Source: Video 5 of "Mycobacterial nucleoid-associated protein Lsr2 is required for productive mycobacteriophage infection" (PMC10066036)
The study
The authors use live-cell fluorescence microscopy to follow phage infection in single Mycobacterium smegmatis cells, comparing wild-type cells with cells lacking the nucleoid-associated protein Lsr2, and comparing different phages.

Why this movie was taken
It is the wild-type condition for phage BPs; companion movies show cells lacking Lsr2 with BPs, and both strains with another phage. Wild-type M. smegmatis mc²155 cells sit in a CellASIC microfluidic chamber under flowing medium at 37 °C. Single panel: phase contrast (grey) overlaid with fluorescence. Green is N-QTF, a probe supplied continuously that becomes fluorescent when built into new mycolic acid membrane, marking cell wall synthesis. Red is SYTOX Orange, which stains the DNA of the added phage particles, given as a 1 h pulse (10⁷ p.f.u. per ml); this phage is not described as carrying a fluorescent reporter gene. When probe and phage enter relative to the clock is not stated. The large round objects are not named in the paper. Clock in h:min, 00:00 to 24:00, 121 frames, so about 12 min apart. Scale bar 5 µm.

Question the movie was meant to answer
What happens over time to wild-type cells exposed to phage BPs, and where do the red and green signals appear?

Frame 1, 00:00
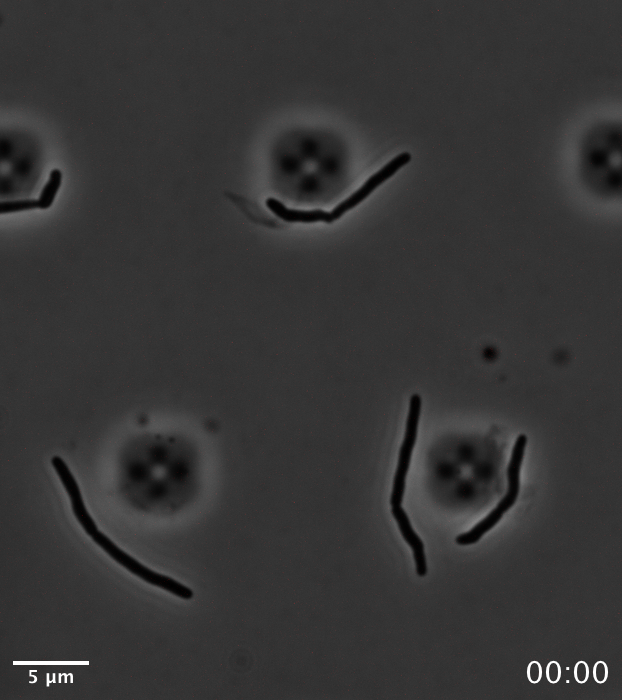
These *Mycobacterium smegmatis* rods grow by inserting new envelope near their poles, then divide at a septum. Outside the peptidoglycan and arabinogalactan lies a mycolic acid membrane. Antigen 85 mycolyltransferases are known to build N-QTF into this layer, so the probe should report where the wall is being made. A phage such as BPs must bind this envelope and pass its DNA through it. In a productive infection, the host then replicates the phage genome and assembles virions, and phage lysins break the wall open. SYTOX Orange on the incoming DNA should show where particles attach. The experiment asks what becomes of cells that still have Lsr2, which organises the bacterial chromosome.

For now the cells look intact and uninfected: they are uniformly phase-dark, meaning dense cytoplasm held inside a sealed envelope, with no clear N-QTF or SYTOX signal on any of them. Either probe and phage have not yet arrived or their signals are too weak to see. The rods span roughly 10–14 µm, and several bend sharply, most clearly beneath the upper round object. Such bends may mark septa between daughters still joined, though phase contrast cannot confirm this. A pale, thin shape beside that upper cell is possibly an old empty envelope, present from the start. The regularly spaced round objects are probably chamber supports.

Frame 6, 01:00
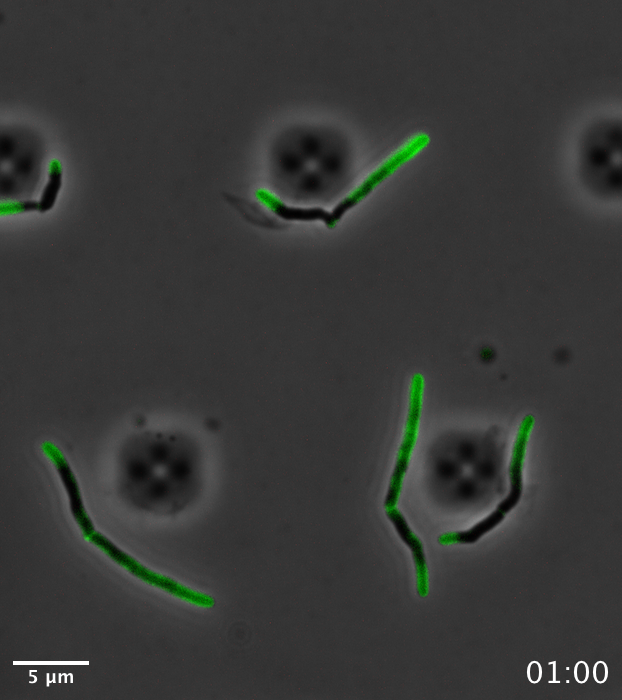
The cells grow and build new envelope at their outer poles, as healthy mycobacteria do. They were already elongating before any label appeared, and over the hour each pair lengthens by roughly 2–3 µm, mostly at the ends. N-QTF then becomes visible on every cell at once, between 00:36 and 00:48, and brightens by 01:00. This synchrony fits arrival of the probe better than a sudden start of wall synthesis.

Labelling is strongest at the poles and often unequal between sister cells: in the upper pair, the longer arm carries more label and its tip advances about twice as far. Label also reaches beyond the length added since onset, so Antigen 85 is probably also modifying existing mycomembrane, or labelled lipid is spreading sideways.

Some joints also gain N-QTF, and the upper pair bends more sharply there, supporting septa with new poles forming. No SYTOX signal or loss of phase density shows infection yet.

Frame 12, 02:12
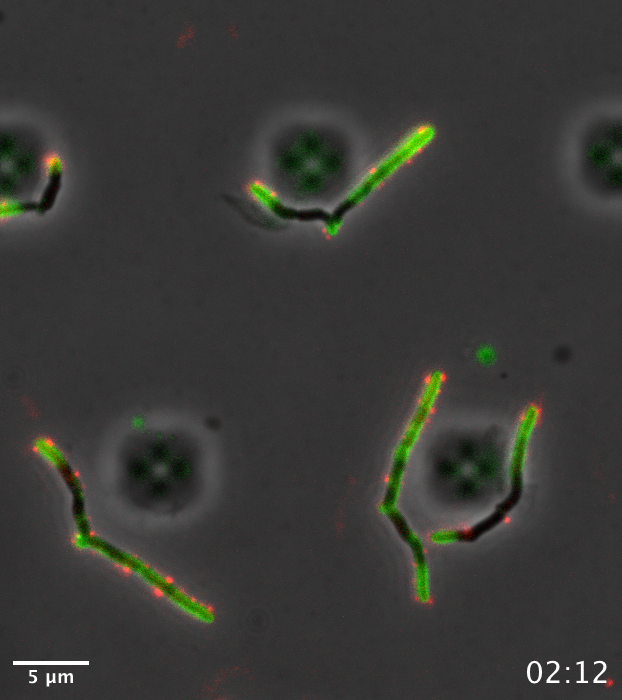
The cells have now met the phage. SYTOX-stained particles reach every cell between 01:24 and 01:36, at least half an hour after the probe did. They bind mainly at old poles, N-QTF-labelled flanks and the new poles opening at joints, whereas the upper pair's older, unlabelled wall stays almost bare. The BPs receptor, or access to it, is therefore probably richest in young envelope. Individual puncta shift between frames, so some binding may be reversible.

Tips advance until about 01:24, then elongation slows sharply or nearly stops. Early infection could cause this, but so could the medium switch that brought phage and dye. N-QTF's brief dimming at 01:36 and later brightening cannot settle it, since background fluorescence rises too.

Diffuse SYTOX signal inside the lower-left pair's shorter arm might be injected phage DNA or dye entering through a leakier envelope. All cells remain phase-dark, so none has lysed.

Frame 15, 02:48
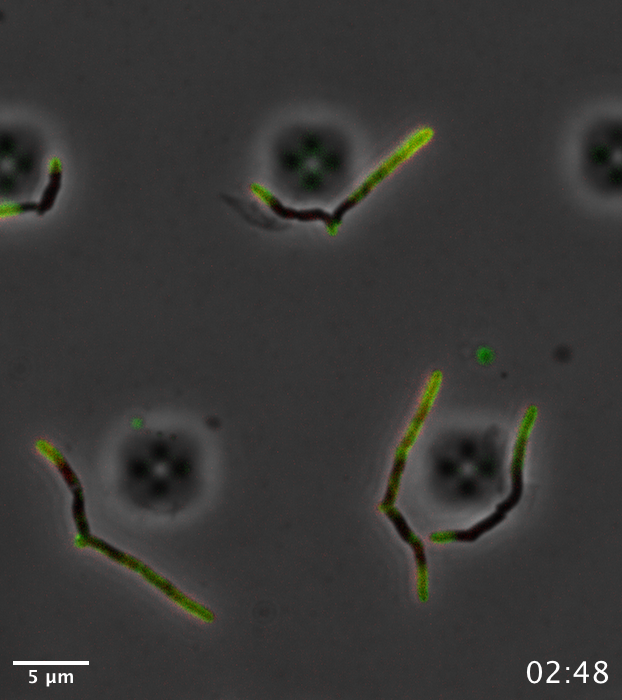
The phage pulse has probably ended, leaving the cells intact but not growing. SYTOX-stained particles still dot every cell at 02:24, in changed positions that again suggest weak or reversible binding. By 02:36 the bright puncta are gone from all cells, and so are the drifting streaks in the medium. This comes about an hour after they arrived, so washout explains the synchrony best. Some phages may already have injected their DNA, or empty or unstained particles may remain bound. Loss of puncta therefore cannot count infections.

A faint SYTOX-channel haze remains along the envelopes and inside some cells, including the lower-left pair's shorter arm. It could be residual dye, dye on DNA inside the cell, or N-QTF bleed-through.

The tips do not measurably advance, so elongation has not resumed after the apparent washout. N-QTF dims on every cell, but the background dims too, so this need not mean lost mycomembrane. All cells stay phase-dark: none has lysed.

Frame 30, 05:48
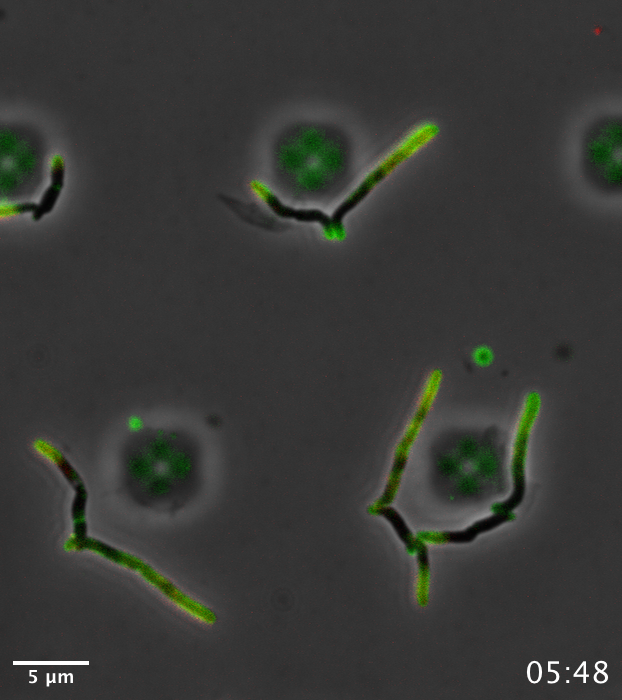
The cells are finishing divisions while barely elongating, so envelope synthesis continues mainly at the new poles. The upper pair's joint grows into two N-QTF-bright lobes, supporting sister poles on either side of a completed septum. The neighbouring pairs' joints push outward too, and N-QTF appears at bends that were unlabelled at 02:48, including that of the lower-right curved cell. General brightening by 03:12 also affects the round objects, so it more likely reflects returning probe than revived synthesis.

Most old poles advance less than 0.5 µm in three hours. The curved cell extends about 0.7 µm at its upper tip, where the SYTOX-channel haze is weakest. Infection could be suppressing growth, but lasting dye or medium stress could too. The haze persists at other old poles yet is weak on bright new ones, making simple N-QTF bleed-through less likely.

No cell has lysed about four hours after phage arrival. Delayed infection, lysogeny (BPs is known to be temperate) or no productive infection all remain possible.

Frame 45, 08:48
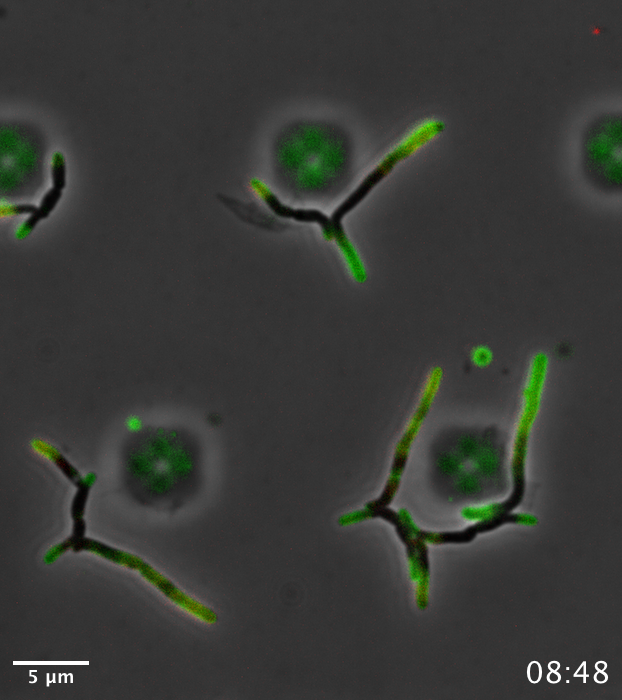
The cells have resumed growth, but mainly at new poles, so envelope synthesis recovers without most old poles. One of the upper pair's lobes grows steadily into an arm about 3 µm longer, while its partner stays a stub. N-QTF-bright poles extend 1–2 µm from other joints, and another emerges at the lower-left pair's upper bend. The curved cell's low-haze old pole also advances about 2.5 µm, more than three times its earlier rate.

Most other old poles, still carrying SYTOX-channel haze, gain less than 0.5 µm. The upper pair's hazed outer end is one of these, yet it now carries a tiny cap with little N-QTF, so it is creeping forward rather than dead. Healthy mycobacteria usually elongate faster at the old pole (PMC10928101), so this reversal suggests lasting local impairment where dye and phage met the envelope. Poles made after the pulse would escape it. This makes a whole-cell shutdown of growth by infection less likely.

No cell has lysed more than seven hours after phage arrival, beyond a typical mycobacteriophage lytic cycle of a few hours. Unproductive infection or lysogeny now looks likelier, though delayed lysis remains possible.

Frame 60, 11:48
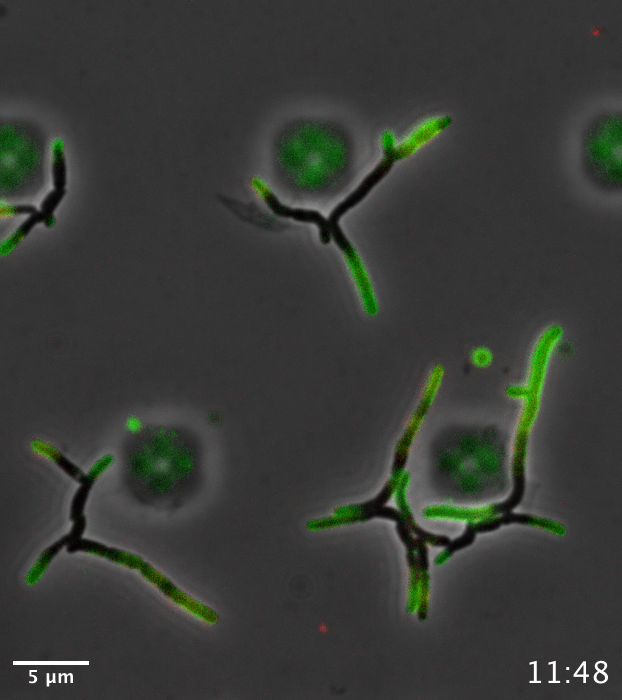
The cells keep growing and dividing about ten hours after meeting the phage. New poles again do most of the elongation, many gaining about 1.5–2.5 µm in three hours, but the old poles no longer behave alike. The curved cell's low-haze old pole extends about 2 µm. Old poles at the left edge, at the bottom of the cluster and at the outer end of the upper pair's long arm recover 0.5–0.8 µm, while about four others stay still. The phage and dye pulse therefore did not arrest old poles permanently. Fresh wall at the upper pair's outer end and the cluster's lower end takes up little N-QTF, although lobes nearby are bright, so label does not measure growth rate alone.

The upper pair's long arm first kinks where its hazed end meets unlabelled wall, then sprouts an N-QTF-bright lobe. This is probably a new pole freed by septation, which would leave the hazed end in its own daughter. The curved cell divides lower down in the same way, and a slender outgrowth lengthens sideways from its upper arm, either an off-axis new pole or a true branch.

The upper pair's stub and the base of its growing arm lose N-QTF while the tip stays bright, so labelled lipid is probably diluted or turned over once synthesis moves on.

No cell has lysed. The absence of puncta is uninformative, because progeny phage would be unstained.

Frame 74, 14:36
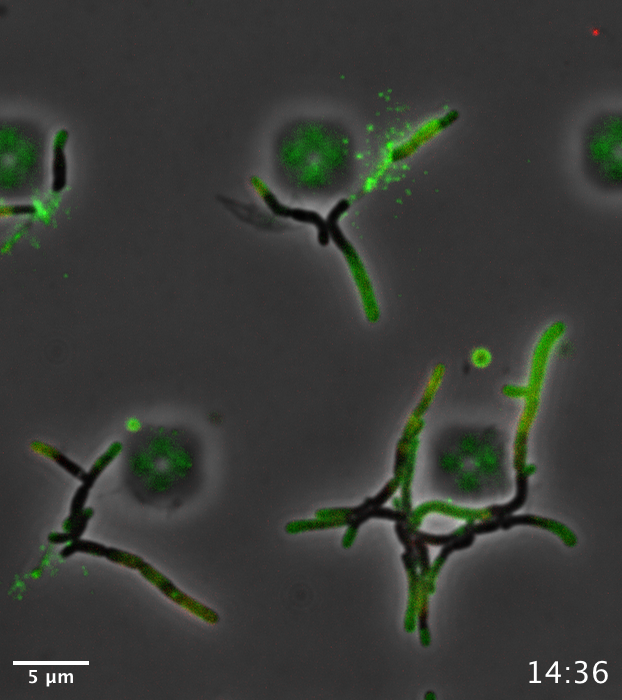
The cells have begun to lyse, about 12 hours after meeting the phage. Between 13:24 and 13:36 the middle compartment of the upper pair's long arm bursts with its young lobe, with no visible swelling or fading beforehand. By 14:12 a short middle compartment at the left edge and the lower-left pair's downward arm have also burst, and by 14:24 the left-edge group's downward arm follows. Neighbouring compartments stay phase-dark, so completed septa sealed them off; this supports the earlier inference that the hazed end had become a separate daughter.

N-QTF-bright fragments scatter even along wall that was almost unlabelled, probably because mycomembrane is shed as vesicles and the probe labels newly exposed lipid. Mycobacteriophage lysins are known to cut peptidoglycan and detach the mycomembrane (PMC6116114), so productive infection is now likelier than I suggested, though unproven. Delayed replication, prophage induction or reinfection by unstained progeny could explain the lateness.

All four lysed compartments carried new-pole growth, while the SYTOX-hazed ends survive. Some of these still recover: the cluster's downward old pole gains about 1.7 µm and takes up N-QTF again at its tip, and the upper pair's outer end adds about 0.6 µm of N-QTF-poor wall. The lower-right cluster also keeps budding new poles, so lysis is not universal.

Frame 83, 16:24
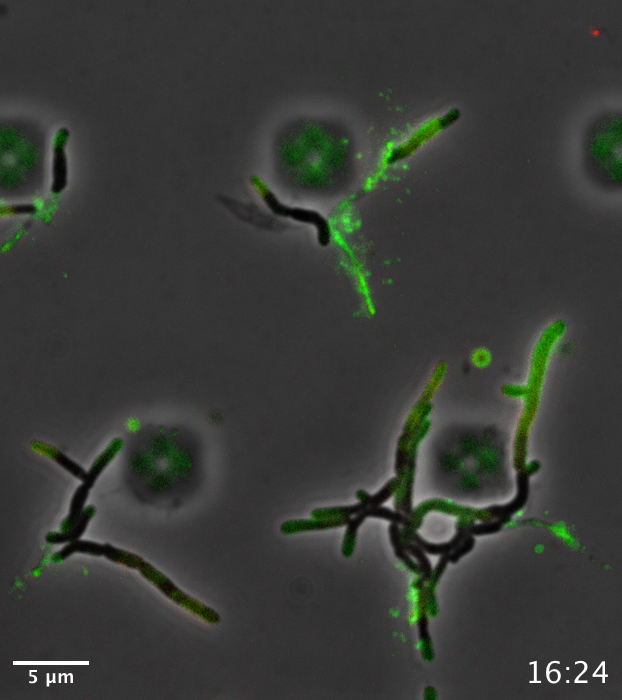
A second round of lysis has begun and now includes the lower-right cluster. After nearly an hour and a half without bursts, three compartments go in turn: a downward arm of the cluster by 15:48, the upper pair's long new-pole arm by 16:00, and the cluster's right-hand curved arm by 16:24. All three barely elongated beforehand, while the cluster's surviving downward old pole, though hazed, advanced about 1 µm, so growth probably stops before the wall fails.

Each cell loses its phase-dark cytoplasm within one or two frames. Collapsed envelope and vesicle-like bodies then light up with N-QTF, even along the upper arm's unlabelled base. The upper arm bursts with that base, yet the adjoining stub and its cell stay intact, so they were already separate daughters.

The upper arm bursts roughly 2.5 h after its neighbour, which fits reinfection by unstained progeny, perhaps also carried to the cluster. Independent prophage induction or delayed replication remains possible. Hazed ends still survive, both those that stay still and the one that grows, so stalling alone cannot explain their survival; failed infection, slower phage replication or lysogenic immunity could protect them.

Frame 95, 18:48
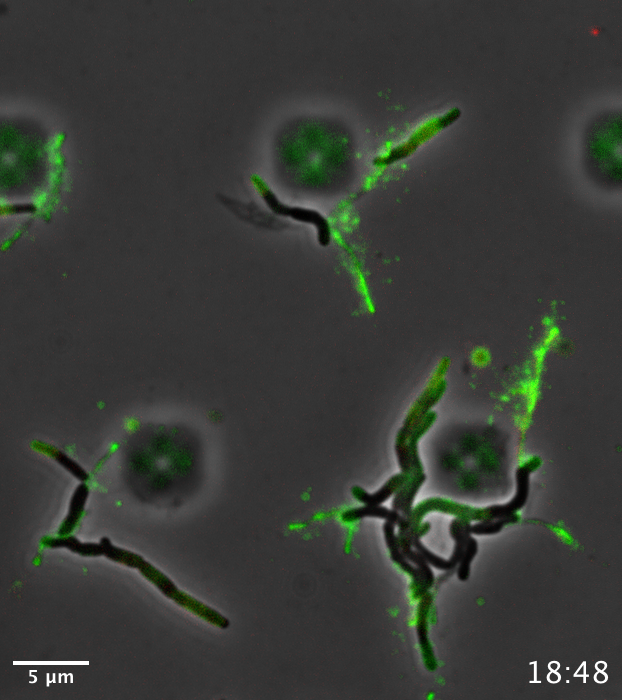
Lysis is spreading compartment by compartment, no longer in separable rounds. A short compartment at the lower-left pair's joint bursts by 16:36, the cluster's long upper arm by 16:48, two left-pointing arms by 17:00 and 17:36, and their downward neighbour by 18:12. The lower-left pair's upper arm goes by 17:36. At 18:48 the left-edge upright cell is lost, over 4 h after its neighbour, as a thin downward compartment of the cluster breaks up. Staggered loss beside earlier bursts fits infection by released progeny, but delayed replication or prophage induction could look the same.

The cluster's upper arm ended in a low-haze old pole that had grown strongly until about 12:00, and the left-edge cell in an old pole that had recovered, so vulnerability is not confined to new-pole compartments. Recent growth may matter more, perhaps because active cells support phage replication better. The upper arm's side outgrowth bursts with it, favouring a true branch sharing its cytoplasm. A faint SYTOX-channel thread survives at the collapsed base, so some haze was probably envelope-bound.

Some hazed ends persist unmoved, but the lower-left pair's long arm, stalled for hours, now advances about 0.7 µm behind a tip with little N-QTF. Even a late-stalled old pole can therefore restart.

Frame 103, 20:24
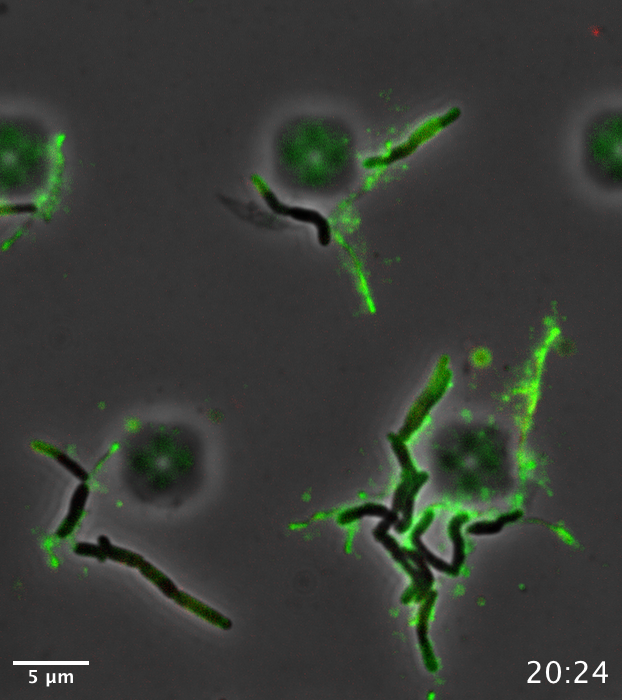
Lysis is clearing the middle of the cluster. One thin compartment, already pale at 18:48, vanishes by 19:00, and the upper left-pointing arm goes by 19:12. The long curved arm below the pillar and the cell flanking the cluster's upper arm burst by 19:48, then a downward bud by 20:12. The lower-left pair loses a short compartment at its joint by then too, leaving a gap between intact neighbours.

The curved arm is caught midway: at 19:36 it turns grey along its length while keeping its rod shape, and one frame later it has collapsed into N-QTF-bright fragments. Cytoplasm therefore escapes before the envelope breaks up, as expected if lysin-weakened wall leaks first. Debris now coats surviving cells, so N-QTF along their sides need not mean synthesis. Close packing would favour local reinfection, but shared timing of induction remains possible.

The upper pair's hazed daughter still grows: its new pole, beside the lysed neighbour, extends about 0.6 µm, while its hazed outer tip, which had crept forward earlier, no longer moves. Active growth alone therefore does not predict immediate lysis.

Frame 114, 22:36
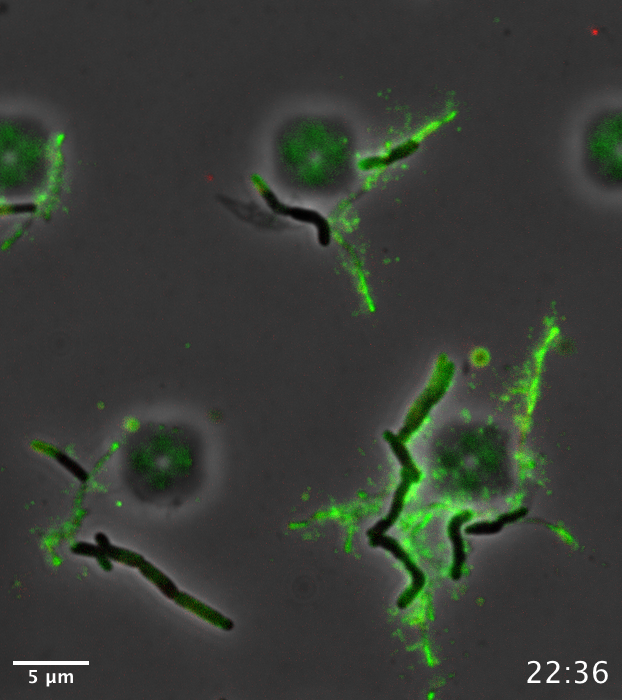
Lysis continues one compartment at a time and now reaches hazed old poles. The cluster's downward chain, whose hazed old pole had regrown several micrometres, bursts by 20:36. In the upper pair's surviving daughter, the outer half bursts between 21:00 and 21:12, while the inner half, whose new pole still creeps forward, stays phase-dark. A septum had therefore probably divided them. Haze therefore gives no lasting protection, and the link between recent growth and lysis weakens: in the upper daughter the quieter sister died first.

In the cluster, a compartment packed beside the chain bursts by 20:48, then the last left-pointing arm by 21:12. After more than an hour without a burst, one limb of the cluster's U-shaped pair and the lower-left pair's upright middle compartment are both lost between 22:12 and 22:24, leaving immediate neighbours intact.

Most survivors extend at most about 0.4 µm, but a new pole budding from the lower-left pair's inner compartment lengthens about 0.7 µm, so at least one cell is still building wall. Survivors may be infected but not yet lysing, lysogenic, or uninfected and slow; intact shape cannot distinguish these. Simultaneous bursts in separate groups fit chance, staggered induction or reinfection equally.

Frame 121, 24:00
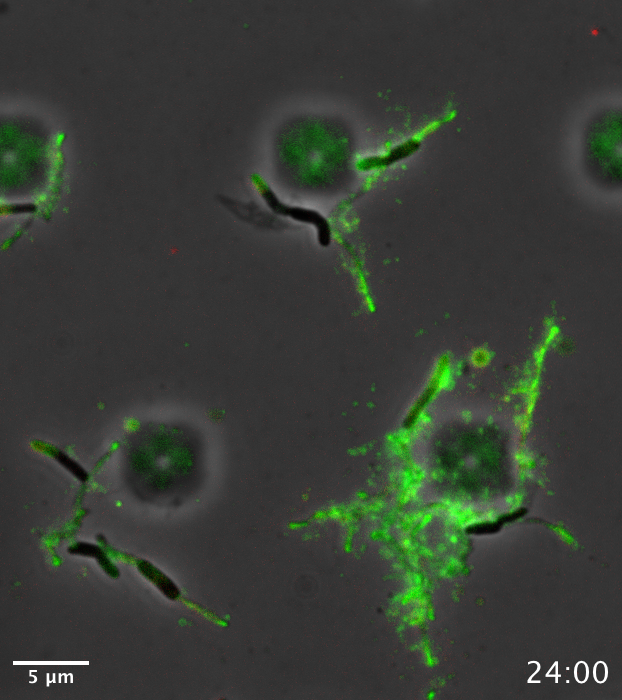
The infection is now consuming most of the cluster. The U-shaped pair's remaining limb bursts by 22:48. By 23:00 the newer arm lying against the hazed upper arm shatters, but the hazed arm itself keeps its full width and most of its phase density to the end, so it is probably intact or only partly leaking. The zigzag chain then goes in quick succession: its lower limb by 23:24, its uppermost segment turning grey at 23:36, and the rest by 23:48. A mycobacteriophage cycle usually takes hours, so these neighbours could hardly have infected one another; more likely earlier progeny reached them together, or they shared a delayed start.

The lower-left pair loses its hazed outer end by 23:12 and an inner compartment by 24:00. The compartment between them stays phase-dark, sealed by septa. The outer end leaves a thin thread of labelled envelope while the chain shreds into N-QTF-bright vesicles. Old, hazed wall may therefore resist disintegration without preventing lysis.

About eight intact compartments remain visible. The lower-left pair's bud still lengthens about 0.5 µm, so at least one survivor is growing. After 22 hours, late, asynchronous productive infection fits best, but the movie cannot separate reinfection from induction, or show whether survivors are lysogens.

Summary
*M. smegmatis* extends its envelope near the poles and divides by septation; Antigen 85 is known to insert N-QTF into the mycomembrane. Cells elongated normally until about 01:24, with labelled poles visible from 00:36–00:48. SYTOX-stained phage reached every cell by 01:36, binding mainly at poles and young wall, and puncta disappeared by 02:36, probably by washout. Elongation nearly stopped, then recovered between 05:48 and 08:48, first from new poles. Several SYTOX-hazed old poles recovered later, slowly or strongly, while others stayed still. The cells kept dividing for about 12 hours after phage contact. From 13:24–13:36, individual compartments lost their phase-dark cytoplasm and collapsed into N-QTF-bright debris, while neighbours stayed intact, probably behind completed septa. Lysis spread irregularly and consumed most of the lower-right cluster by 23:48. About eight compartments remained intact at 24:00, at least one still growing. Late, asynchronous productive infection fits best, with lysin-driven wall failure inferred rather than seen. Reinfection, prophage induction or delayed replication could explain the timing.

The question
The movie answers this partly. It clearly shows the fate of wild-type cells: growth to 01:24, arrest, regrowth (08:48, 11:48), then staggered lysis from 13:36 to 24:00, with a few survivors. SYTOX puncta mark phage at poles, joints and young flanks from 01:36 to 02:24; afterwards only a haze remains, chiefly at old poles (02:48, 11:48). N-QTF marks most growing poles, then brightly labels lysed envelope and vesicles (18:48, 24:00). The movie does not show phage replication or which cells were infected, since progeny would be unstained. No unexposed control is shown, so it cannot prove that phage caused each lysis. In the companion movie of BPs on cells lacking Lsr2, growth also pauses at 01:36 and bursts begin about 16:48, so neither needs Lsr2; with so few cells, the later onset there does not reveal Lsr2's role. Wild-type cells given the other phage lyse far sooner, about four hours after contact.

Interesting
Growth polarity shifts: after the pulse, poles made later grow first, although healthy mycobacteria usually favour the old pole. The effect is partial, because roughly half of the exposed old poles resume, the cluster's downward one by several micrometres. Local, reversible envelope damage could explain this, but the cause is uncertain. Pulsing dye alone, phage purified from free dye, or plain medium, while tracking a polar growth protein such as Wag31, would separate them.

Lysed wall gains N-QTF even where it was nearly unlabelled at 11:48, while some regrowing old poles take up little. Surviving Antigen 85 may label newly exposed lipid, or probe may partition into debris. I am confident of the gain, not the mechanism. Antigen 85 inhibition, or a probe that cannot be incorporated, would test it.

Septated sisters die hours apart: the upper pair's hazed outer half burst by 21:12, while its inner half survived to 24:00. They may differ in phage entry, replication or lysogeny. The separation is clear; the reason is a guess. A BPs reporter, lineage tracking and sequencing of survivors would help.

